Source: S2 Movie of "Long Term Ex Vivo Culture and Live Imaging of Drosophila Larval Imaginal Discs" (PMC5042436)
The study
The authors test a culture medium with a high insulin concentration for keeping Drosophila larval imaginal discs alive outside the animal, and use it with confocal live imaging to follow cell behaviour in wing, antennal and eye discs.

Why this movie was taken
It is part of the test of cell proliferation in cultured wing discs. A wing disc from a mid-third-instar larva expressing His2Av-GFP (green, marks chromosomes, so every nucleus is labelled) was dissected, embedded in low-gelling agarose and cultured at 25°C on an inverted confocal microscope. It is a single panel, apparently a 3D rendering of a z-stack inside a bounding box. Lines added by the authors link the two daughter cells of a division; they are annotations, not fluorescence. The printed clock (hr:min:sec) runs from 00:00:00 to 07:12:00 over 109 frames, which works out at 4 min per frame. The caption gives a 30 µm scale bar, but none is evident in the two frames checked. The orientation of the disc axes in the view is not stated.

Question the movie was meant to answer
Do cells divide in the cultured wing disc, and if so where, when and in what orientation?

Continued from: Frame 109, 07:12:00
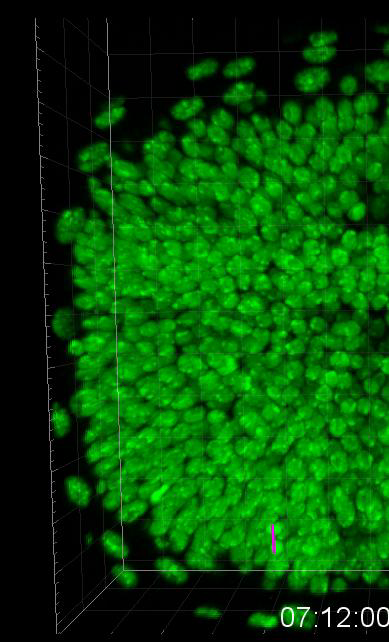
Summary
The wing disc is a growing epithelium whose tall, crowded cells share space by staggering their nuclei. His2Av-GFP follows their chromatin: nuclei become granular, compact into a plate, separate into two bright bodies, then dim as daughter chromatin relaxes. Cells were already dividing within the first 12 min and were still doing so at 432 min, with 113 linked pairs. Many took about 8 to 12 min from visible clumping to separated daughters, though one upper-right cell looked granular for nearly 30 min (360 to 388).

Divisions were scattered but came in bursts, notably on the left near 168 to 180 min and in the upper left near 252 to 264. They became sparser late: 100 pairs in the first 336 min (about 18 per hour) and 13 in the last 100 min (about 8 per hour). The tissue stayed largely intact, and no wave of nuclear fragmentation appeared. The high-insulin medium is therefore compatible with continued mitosis; without a low-insulin comparison, the movie cannot show that insulin sustains it. Loss of dense packing in the last frame probably reflects the depth in view.

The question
Cells do divide in the cultured disc: this is answered clearly, for example by the two left-margin plates at 116 min that were linked as daughters at 120 (shown at 02:00:00), and by the final lower pair at 432 (07:12:00).

Where and when are answered partly. Divisions occur across the upper, central, lower and marginal disc proper, and some in the gap beside the presumed peripodial row (linked at 12 and 160 min, unlinked near 196 and 208). Links understate the total, because several cells formed a plate and separated into two bodies without one. Disc axes are unknown.

Orientation is answered only in projection. Neighbours often differed, as in the two central divisions around 120 min. Overall the links lean weakly toward the view's long axis: 71 of 110 measurable links lie within 45° of it, against 55 expected by chance. Foreshortening of a tilted, curved sheet could produce this, so orientation within the sheet needs 3D coordinates.

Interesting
1. Division axes settle late. Where a bar could be measured, its long axis differed from the later link by a median of 77° at 4 min before the link, 67° at 8 min and 54° at 12 min; one upper-left plate swung markedly between 256 and 260. Other work on wing discs likewise finds spindle angles, measured relative to the tissue plane, unreliable until anaphase [PMC4958339]. Moderate confidence, because early clumps are harder to measure and plates are seen in projection. Test with 3D spindle-pole tracking.

2. Neighbouring cells sometimes entered mitosis together (left, 168 to 180 min; upper left, 252 to 264). Links within roughly four nuclear diameters and 16 min of each other were commoner than when times were shuffled (58 pairs against 42 ± 6). They may share a cell-cycle phase through lineage or String/Cdc25 control. Moderate confidence in the clustering, low in its cause. Test with FUCCI and clonal labels in 3D.

3. Proliferation probably slowed late. Besides the links, condensed bodies in view fell from about 13 to 7 per frame after 368 min, while overall brightness held steady, so bleaching is not the reason. Culture ageing, light exposure or normal fluctuation could be. Moderate confidence for this disc, low in the cause. Test with blind 3D counts across several discs, with refreshed medium and reduced illumination.

4. Daughter chromatin relaxed at different speeds: the left-central pair of 156 min had faded by 164, whereas the upper-right pair of 388 was still compact 16 min later. Mitotic exit may vary, or late daughters may be stressed. Moderate confidence in the difference, low in its cause. Test by measuring nuclear volume and intensity alongside a nuclear-import reporter and a caspase sensor.

